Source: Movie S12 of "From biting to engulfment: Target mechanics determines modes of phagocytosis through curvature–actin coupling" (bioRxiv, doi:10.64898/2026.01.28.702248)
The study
The authors combine computer simulations of two interacting deformable vesicles with experiments on phagocytes and their targets, to ask how the mechanical properties of a target affect its handling. One experimental system is the early zebrafish embryo, whose epithelial cells interact with apoptotic cells or synthetic targets.

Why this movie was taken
It follows three kinds of target in living Tg(actb1:Lifeact-GFP) embryos. Cyan is Lifeact-GFP (F-actin). Red is the target. Left (labelled "Apoptotic cells"): mosaic cells made apoptotic by bax mRNA, co-expressing the membrane marker Lyn-tdTomato. Middle: 1.3 kPa hydrogel beads (8.8 µm). Right: 80 kPa hydrogel beads (8.2 µm). Beads carry a phosphatidylserine-containing, Texas Red-labelled lipid coat and were transplanted into the animal cap, near the epithelial layer, at sphere stage (4 hpf). Yellow lines are x/y trajectories from 3D tracking; yellow circles probably mark tracked targets (not explained). Each panel has its own clock (h:min:s), from 00:00:00 to 02:00:42 (left), 02:06:05 (middle) and 01:58:40 (right). Frame interval and projection are not stated. Scale bars 40 µm.

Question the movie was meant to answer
How do apoptotic cells and beads of two stiffnesses behave over time in the embryo, and does their movement differ?

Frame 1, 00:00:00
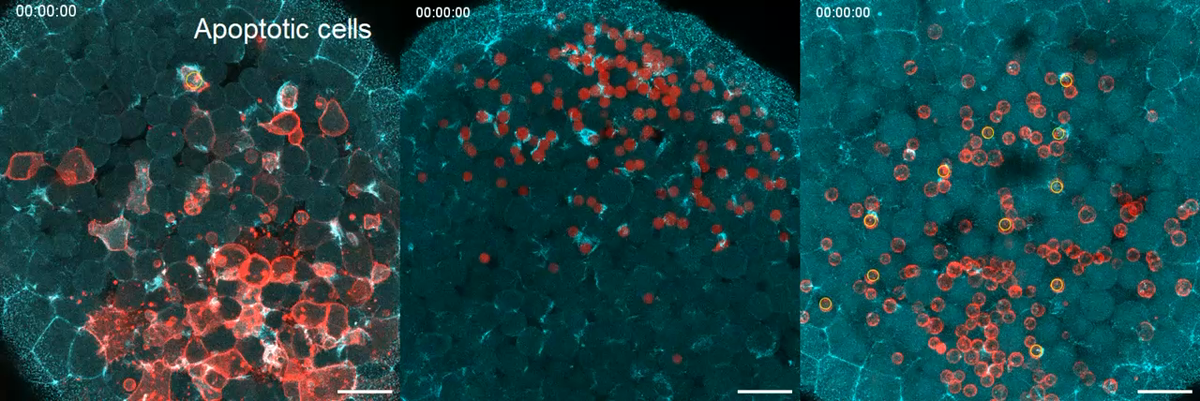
The embryo is a ball of loosely packed, rounded deep cells under a thin, sealed epithelium, which acts as its phagocyte before professional ones exist. In earlier zebrafish work, such epithelial cells recognised phosphatidylserine on dying cells, engulfed them with actin-built cups and pushed them around with actin-rich protrusions, spreading them among several phagocytes. Beads sharing that lipid signal but differing in stiffness ask whether target mechanics alter this handling. Squeezing by motile deep cells could also move targets, so displacement alone won't identify the motor.

At the start, Lifeact outlines broad polygonal epithelial cells with speckled apical surfaces at the embryo's edges, while the deep cells have faint cortices. The bax mosaic is dying asynchronously: some Lyn-tdTomato cells are still large and smooth-edged, whereas others have already broken into small round bodies and debris. Dense F-actin abuts several of these, which could be neighbours' protrusions or cups, or the dying cells' own contracting cortex. The soft beads lie mostly grouped near the epithelial margin, with bright actin patches among them. The stiff beads are spread between deep cells, with only a few local actin accumulations, though Lifeact background is higher here. No engulfment can be confirmed yet, and these different starting positions could themselves influence later movement.

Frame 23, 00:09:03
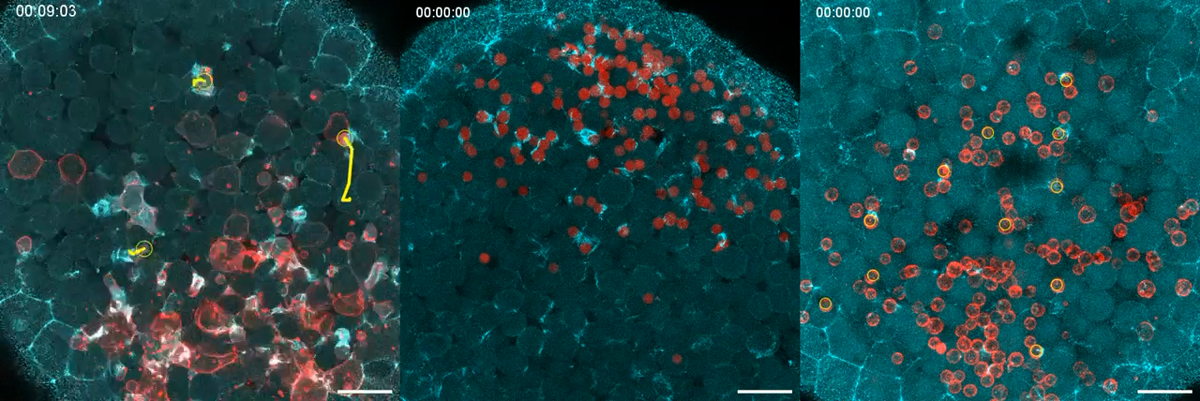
Around the dying cells, one small target is now being carried across the tissue. After dithering for about 3 minutes it ran roughly 45 µm in 4.5 minutes, some 10 µm/min and far more than the others. A fragment between the deep cells moved only about 10 µm, and the one near the top, wrapped in a dense Lifeact cloud, merely wandered in place. Dense Lifeact lies beside the fast target, and behind the shorter-moving one on the side it came from. That placement fits actin-rich protrusions pushing from the rear, though the protrusions cannot be traced back to an epithelial cell here, and shuffling by deep cells remains possible for the short displacements.

In the dense mosaic, some large, smooth Lyn-tdTomato cells persist, but irregular bodies and bright actin patches stand out more. This probably reflects continuing fragmentation and more contact with neighbours, although cells moving through the imaged depth could contribute.

Both bead panels remain at time zero, so nothing can be compared yet.

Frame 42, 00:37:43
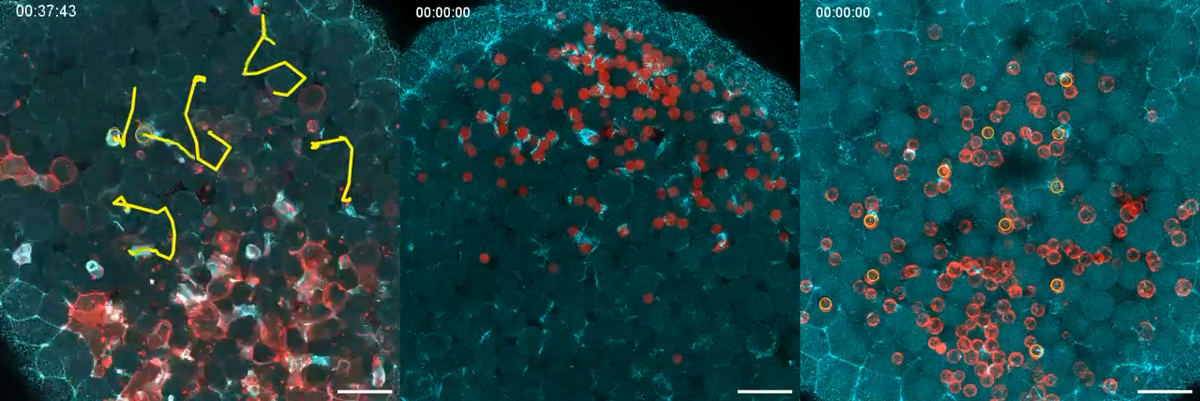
The dying-cell targets are moving in runs and pauses with sharp turns, each on its own course. The target that had merely wandered near the top set off after about 13 minutes, covering nearly 60 µm in under 5 minutes, then looped back before its track ended. A second one nearby changed direction several times along roughly 100 µm of path. In both, dense Lifeact sat on the trailing side at successive time points and switched sides as the heading changed, which is strong support for pushing from behind. The early fast mover turned sharply, ran another 20 µm and then stopped. The fragment between deep cells also doubled back, so its long path left it only about 35 µm from its start. Neighbouring targets heading different ways argue against bulk tissue drift, and repeated pushes, perhaps from successive epithelial protrusions, would explain the turns, but no pushing cell can be traced to the epithelium.

Later, one body crossed about 45 µm of tissue in 6 minutes, and another ran a similar distance before it stopped and became ringed by dense Lifeact. This could be a phagocytic cup or its own cortex. Several tracks end without showing whether those targets were engulfed or lost from tracking.

Large Lyn-tdTomato cells persist in the dense mosaic. Both bead panels remain at zero.

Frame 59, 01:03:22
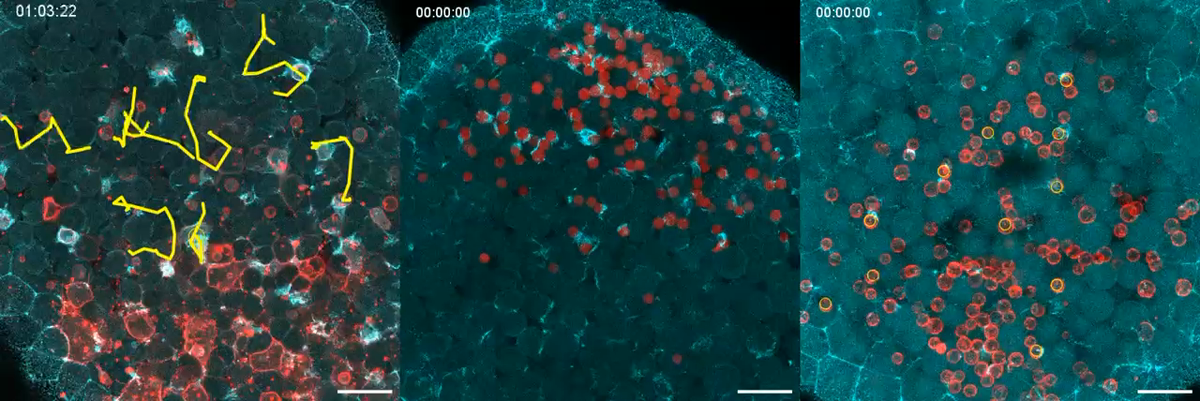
Transport of dying-cell targets continues, and it is reversible. A newly tracked body ran about 45 µm in some 4.5 minutes toward the dense mosaic, then turned back on itself, and dense, fan-like Lifeact now lies against it. Another advanced in zigzags to the edge of the view, covering roughly 65 µm net in about 20 minutes. The body that had crossed the tissue made only a short further advance before doubling back, and its track ended. Such abrupt turns suggest episodic pushes from changing directions, probably as protrusions engage and let go. The dense F-actin patches around targets also change shape and place within minutes, although an epithelial origin still cannot be traced.

An untracked body near the top shows death in progress: a large Lifeact-rich object holding bright Lyn-tdTomato bodies stayed whole for several minutes, then gave way to several smaller pieces, each with F-actin around it. It may be a dying cell splitting under its own contracting cortex, or a phagocyte handling fragments. Small Lyn-tdTomato bodies are now more widespread in the previously sparse region, consistent with dispersal plus ongoing fragmentation. Some larger Lyn-tdTomato cells seem to contain round bodies, but engulfment, internal blebs and overlap in depth cannot be separated.

Both bead panels remain at zero, so the stiffness comparison is still untested.

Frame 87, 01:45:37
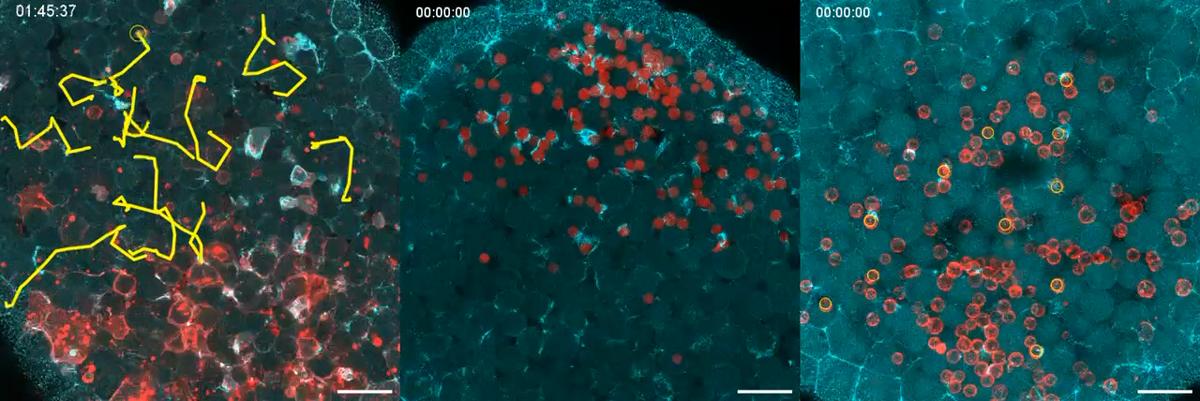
The epithelium's likely handling of dying cells now produces its longest sustained transport. A newly tracked body dithered at the edge of the dense mosaic for several minutes, then travelled about 100 µm in some 14 minutes to the embryo margin, near the epithelium. Dense Lifeact lay on its trailing side during the run, as expected if actin protrusions push from behind, although a motile cell carrying or dragging it cannot be excluded.

The fan-associated target also reversed, running roughly 65 µm away from the mosaic within 8 minutes before its track ended. Higher up, two tracked bodies flanked a Lifeact-rich patch, and one later moved about 40 µm away in a different direction. One protrusive site may thus act on several targets, but this is a guess.

Other Lifeact patches came and went within minutes. Some large Lyn-tdTomato cells still contain bright bodies, so uptake and fragmentation remain indistinguishable.

The bead panels are still at zero.

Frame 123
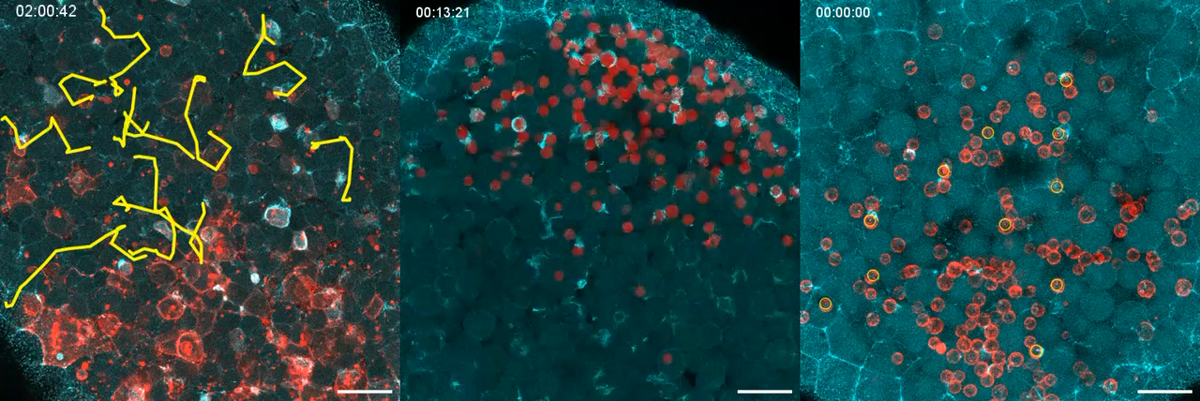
The dying-cell record ends with transport still under way. The last tracked body moved roughly 28 µm in 9 minutes, then lingered at the edge of the view, where its track ended. Several Lifeact-rich cells that had been irregular and protrusive now appear as blocky, rimmed cells or small, dense bodies. This probably reflects cortical contraction during rounding or death, although movement through depth could contribute. Round bodies persist inside a few large Lyn-tdTomato cells, but uptake still cannot be told from internal debris.

The soft-bead sequence now runs. By 13 minutes the beads still form a band beneath the epithelium, and F-actin patches among them have come, gone or shifted. A few beads are ringed by Lifeact, as an actin cup would look, and because inert beads have no cortex, this actin must be cellular. The PS-coated surface may therefore suffice for local engagement. No long runs are evident yet: two isolated deep beads shifted only about 7-8 µm, both to the same side, and the embryo margin itself moved, so part of the rearrangement is tissue or sample motion. The stiff beads remain at zero.

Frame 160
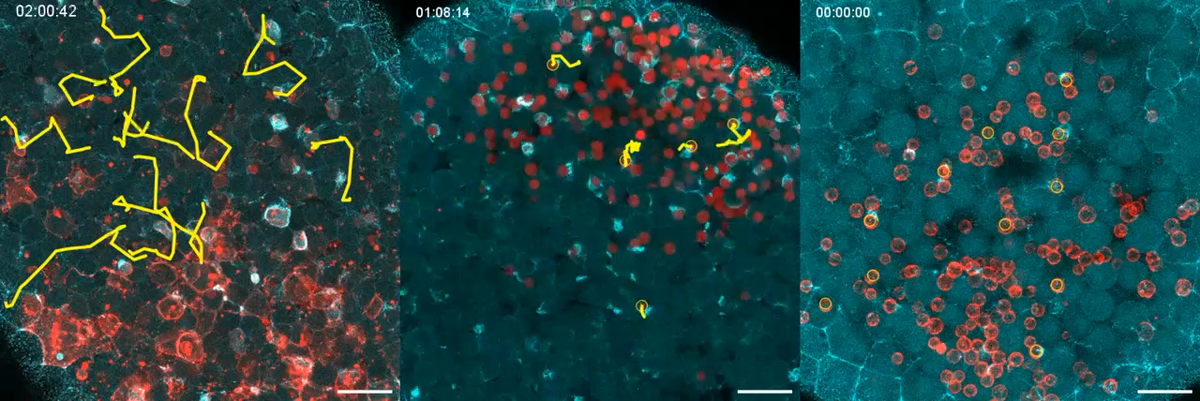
The embryo's cells now move a few soft beads, but over shorter distances and more slowly than they moved the dying bodies. The clearest case drifted about 23 µm in 19 minutes toward the epithelial margin, then turned back within the next 9. A second dithered in place for about 20 minutes before shifting about 14 µm, and one near the epithelium moved about 18 µm in 9. Their different courses argue against sample drift alone. A bead has no motor, so the reversal supports a push or pull from cells that can change direction.

An elongated Lifeact-rich process reached the dithering bead early, and dense F-actin lay on its other side 10 minutes later, as if successive protrusions opposed each other, though deep-cell jostling could contribute. Most actin patches and rings were short-lived, but one very dense patch formed about 20 minutes in, where a brightly lipid-labelled clump had just appeared among the beads, and after some 50 minutes it still cradles them. It could be a stalled cup gathering beads and loose coat, or a rounded cell. Uptake is unconfirmed. Crowding and few tracks limit the comparison; the stiff beads remain at zero.

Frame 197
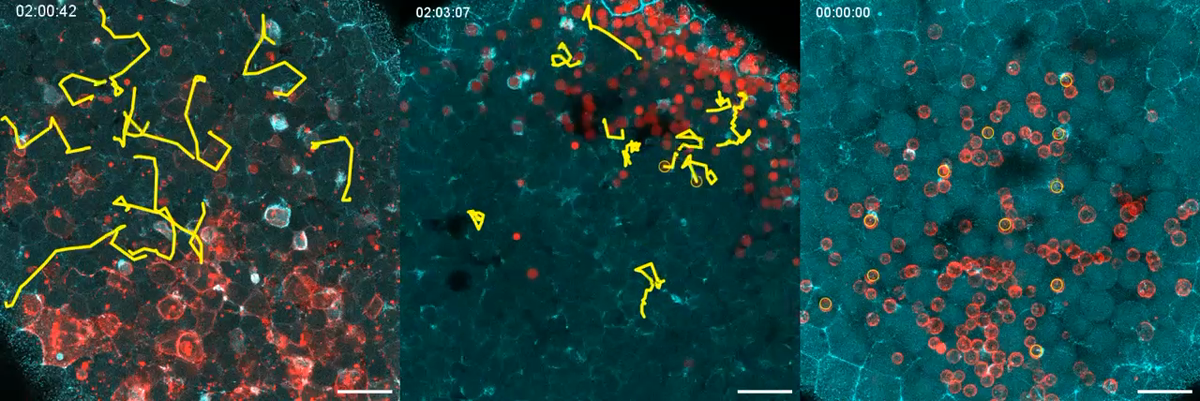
The embryo's cells can also move a soft bead a long way. A newly tracked bead travelled about 45 µm in 7.5 minutes and roughly 50 µm overall, nearly straight toward the edge of the view near the epithelial margin. Over half of this came in a single 1.5-minute step, after which a Lifeact streak lay on its trailing side. Such a pace matches dying-cell runs, although crowded neighbours leave some chance of a swapped identity. Long runs seem uncommon: one bead crept about 20 µm toward the epithelium in small zigzags over nearly half an hour, a late-tracked one looped back to end 10-15 µm from its start, and an isolated deep one advanced about 30 µm before reversing.

Beads also gather at the epithelium. The number within 30 µm of the embryo's edge rises from about 4 to roughly 10, and groups now lie inside the F-actin outlines of individual surface cells. This is how epithelial uptake would look, but beads pressed against the cells' undersides would look the same, and a shift in imaged depth may contribute because deep Lifeact patches fade. The long-lived actin patch among the beads shrinks to a cup-like rim around one bead, which favours a slow or stalled cup over a rounded cell. The stiff beads remain at zero.

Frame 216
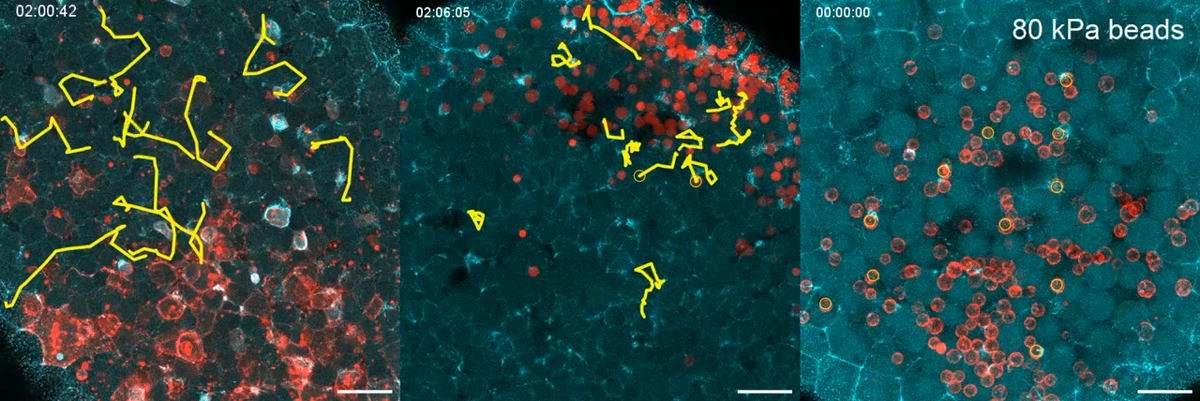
The soft-bead record ends without a securely shown new run. One tracked bead shifts about 5 µm in 1.5 minutes with a small Lifeact patch just behind it, as a brief push would look, but its last tracked step of about 15 µm lands where no bead is visible, so it may have slipped in depth or been mistracked. A neighbouring tracked bead stayed put, so the small shift was local rather than tissue drift. Beads still crowd inside the F-actin outlines of surface cells, without proof that they are internal. Elsewhere a star-shaped Lifeact patch brightened among deep cells some 25 µm from the nearest beads, suggesting that protrusive actin here does not require a target. Dense F-actin also now abuts a small bead clump, without evidence of uptake.

The stiff beads are still at their starting point. Their lipid label forms rings, whereas the soft beads look filled, so coat presentation, as well as stiffness, might differ, though imaging could explain this.

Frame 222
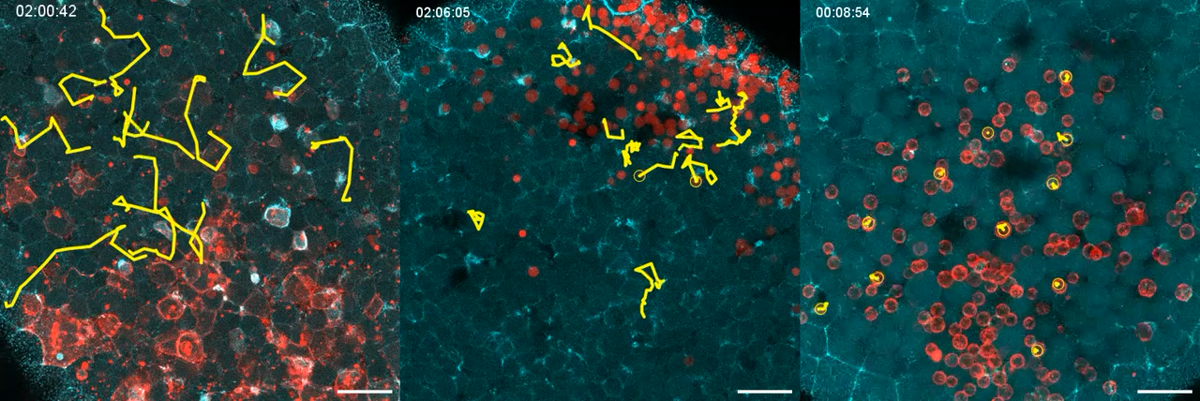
The embryo's cells barely displace the stiff beads at first. Most beads tracked over these nine minutes jiggle within about half their own diameter, ending some 1-4 µm from their start in differing directions; the largest shift is about 7 µm. A dying-cell target ran 45 µm within a similar time, but the isolated soft beads had moved only about 7-8 µm by 13 minutes, so no stiffness effect can be read yet. Such small, uncoordinated shifts fit jostling by rounded deep cells, or tracking noise, better than directed pushing.

Actin does contact the beads. A dense Lifeact patch flares against one bead in a short row around three minutes and is almost gone by the next time point; that row rearranges by several micrometres, but nothing is carried off. The Lifeact accumulations beside some tracked beads at the start also fade, whereas a bright patch stays lodged between the two beads of one pair throughout. Brief protrusions, abortive cups or a stalled contact could explain this. Most beads lie among deep cells, so limited epithelial contact, rather than stiffness, could explain the stillness.

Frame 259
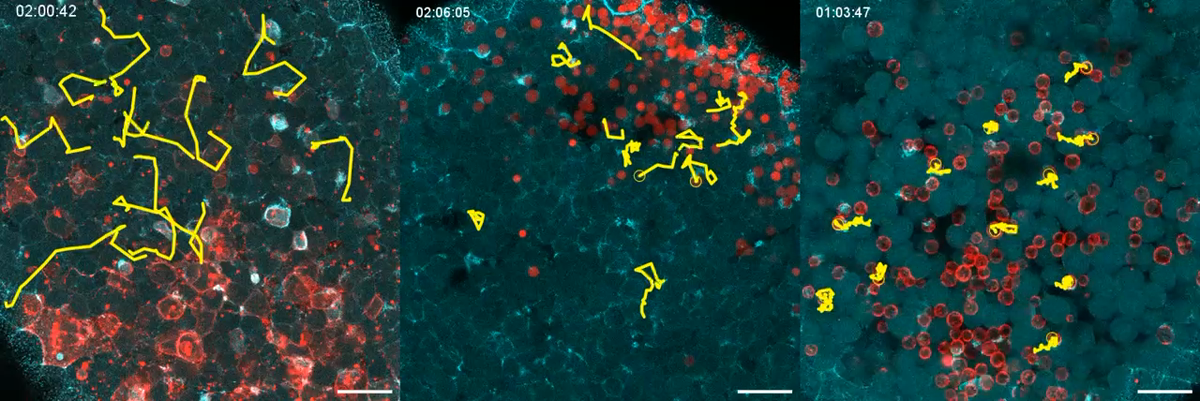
The embryo's cells still give the stiff beads no sustained runs, only a slow creep. Over this hour the farthest tracked beads moved about 20 µm, some 0.4 µm/min, while several others ended within 5-8 µm of where they began; one near the centre shifted about 12 µm and came back. Beads on opposite sides tend to creep outward, so gradual tissue spreading or deep-cell rearrangement probably explains much of the motion.

Actin engagement can nevertheless last. Dense Lifeact stays with the same bead pair, on and off, for nearly the whole hour, at first between the two beads and later cupping one side, and at 55 minutes a spiky patch flares beside one of the farthest-moving beads, which then shifts only about 7 µm in 9 minutes. Cells thus seem to recognise the coat, yet contact does not become rapid transport, perhaps because a stiff bead gives protrusions poor purchase.

Rounded deep cells now fill the view and the epithelial outlines have faded, suggesting a deeper imaged plane. Scarce epithelial contact therefore remains an alternative to stiffness.

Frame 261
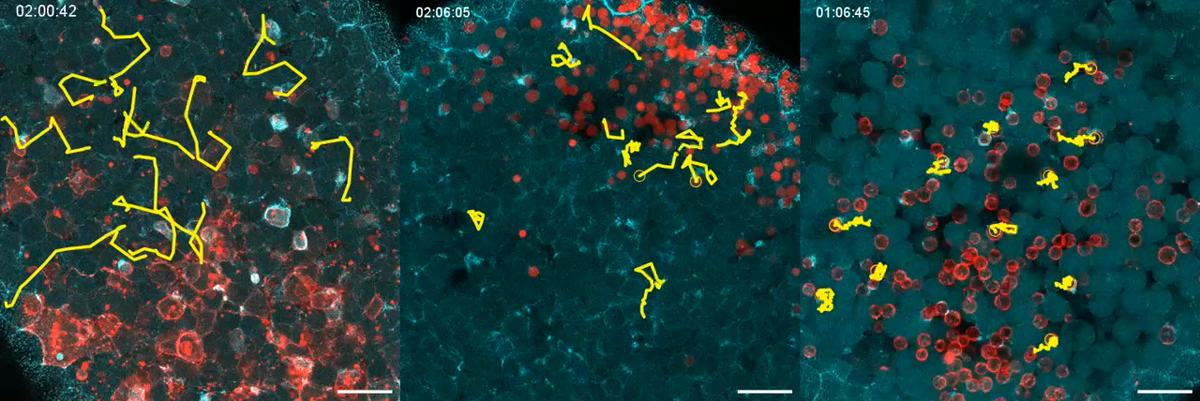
The embryo's cells still hold the stiff beads almost in place. Over these three minutes most tracked beads shift by no more than about 2 µm, which is hard to separate from jostling or tracking noise. The exception, a bead among deep cells toward the upper side of the bead field, moves about 5 µm in the second half of the interval. That step resembles a brief nudge, but it is not yet a run and no pushing protrusion can be identified.

Contact persists even where movement does not. A small, dense Lifeact patch stays against one tracked bead that barely moves, and an isolated bead near the edge of the group keeps a Lifeact-rich rim throughout. This supports the idea that actin engagement does not automatically produce transport. Either site could be a stalled cup, a weakly gripping protrusion or a neighbour's cortex. The surrounding deep cells keep nearly the same arrangement, so they probably exert little net force on the beads over this short period.

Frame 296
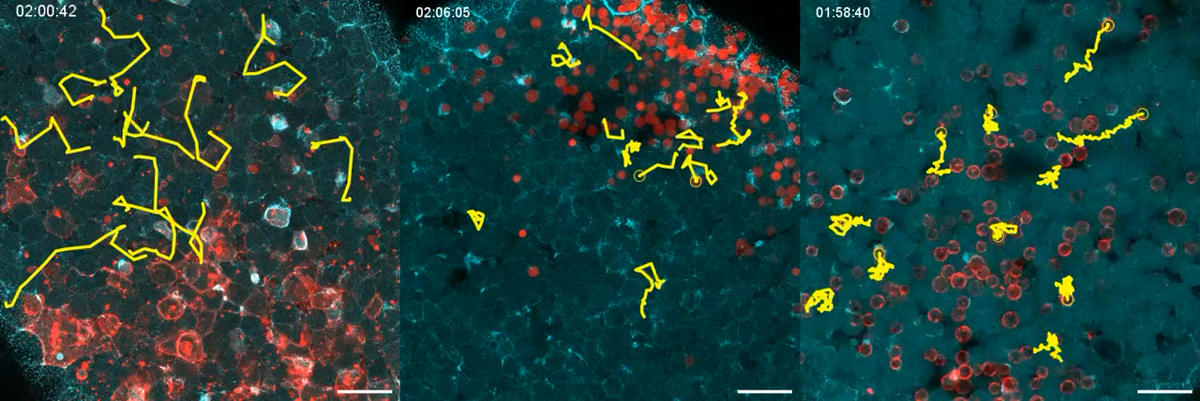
The stiff beads keep creeping rather than running, but the creep adds up. Over these 52 minutes two beads toward the edge of the group move about 35 and 40 µm outward, one of them reaching roughly 60 µm over two hours, and a third moves about 25 µm. Their progress is gradual, averaging below about 1 µm/min, against 7-13 µm/min in dying-cell runs. Several others stay within about 10 µm. Untracked beads near the movers shift in similar directions and the group loosens, so much of this is probably deep-cell rearrangement as the blastoderm spreads.

Actin still engages the beads. The bead pair that held dense Lifeact through the first hour keeps it, on and off, for another 35-40 minutes, about an hour and three quarters in all, and a rim forms around another bead by the end. Neither contact becomes a run. Star-shaped Lifeact patches appear late between cells, away from beads, so protrusive cells are present here. Weak force transfer to stiff targets would fit, but depth, epithelial contact and coat differences remain uncontrolled.

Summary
In earlier zebrafish work, epithelial cells acted as early phagocytes: they recognised phosphatidylserine on dying cells, engulfed them with actin cups and moved them with pushing actin protrusions called epithelial arms [PMC13522565]. Here, dying-cell bodies moved in runs and pauses with sharp turns from the first 9 minutes. They covered about 45 µm in 4.5 minutes, nearly 60 µm in under 5, and later about 100 µm in 14 minutes (by 01:45:37). Neighbours took different courses, and dense Lifeact repeatedly sat on the trailing side of runners and switched sides as they turned, as expected of pushing, although no pusher could be traced to the epithelium.

Soft beads gained short-lived actin patches and rings by 00:13:21. They mostly dithered or made short excursions through 01:08:14, but one later ran about 45 µm in 7.5 minutes. By 02:03:07 groups of soft beads lay inside the F-actin outlines of surface cells. Stiff beads jiggled, mostly within 1-4 µm, by 00:08:54, then crept, mostly below 1 µm/min. Most stayed local, although two moved far outward, one by about 60 µm, by 01:58:40. Actin contacted all three targets. Engulfment was never confirmed.

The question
Movement differs, so the movie answers partly. Dying-cell bodies made long, fast, turning runs (left panel, 01:03:22 and 01:45:37). Soft beads were intermediate: mostly local, with occasional excursions of 20-50 µm, the fastest matching dying-cell pace (middle, 01:08:14 and 02:03:07). Stiff beads showed no fast runs, only jiggling and slow creep (right, 00:08:54 and 01:58:40). This order fits stiffness limiting transport, but does not prove it. Each condition has one embryo and few tracks; track durations, starting positions, imaged depth and possibly coat presentation differ. Dying bodies also differ from beads in size, shape, signals and possible self-generated blebbing. Net displacement alone misleads, because slow creep reached 60 µm.

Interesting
First, dense Lifeact stayed, on and off, with one stiff bead pair for about an hour and three quarters without fast transport. Recognition and force transfer may be separable, or this could be a stalled cup. Confidence is good for contact, low for the mechanism. Mosaic epithelial membrane labelling and traction measurements with deformable beads, using matched coats and positions, would test it.

Second, soft beads gathered at the epithelium: those within 30 µm of the embryo's edge rose from 0-1 to roughly 10, and many sat within single-cell outlines. They may have been taken up, or pressed against the cells from below. I am confident of the gathering, less of uptake, and the stiff-bead view has too little epithelium late on to compare. Optical sections through the epithelium, or a label for phagosome membranes, would decide.

Third, dying bodies and some soft beads reversed direction within minutes. Competing or successive protrusions from several cells could cause this, perhaps sharing targets among phagocytes. I am confident of the reversals, and moderately of pushing from the rear, but not of which cells push. Multicolour labelling of individual epithelial cells, or local optogenetic Rac inhibition, could identify them.

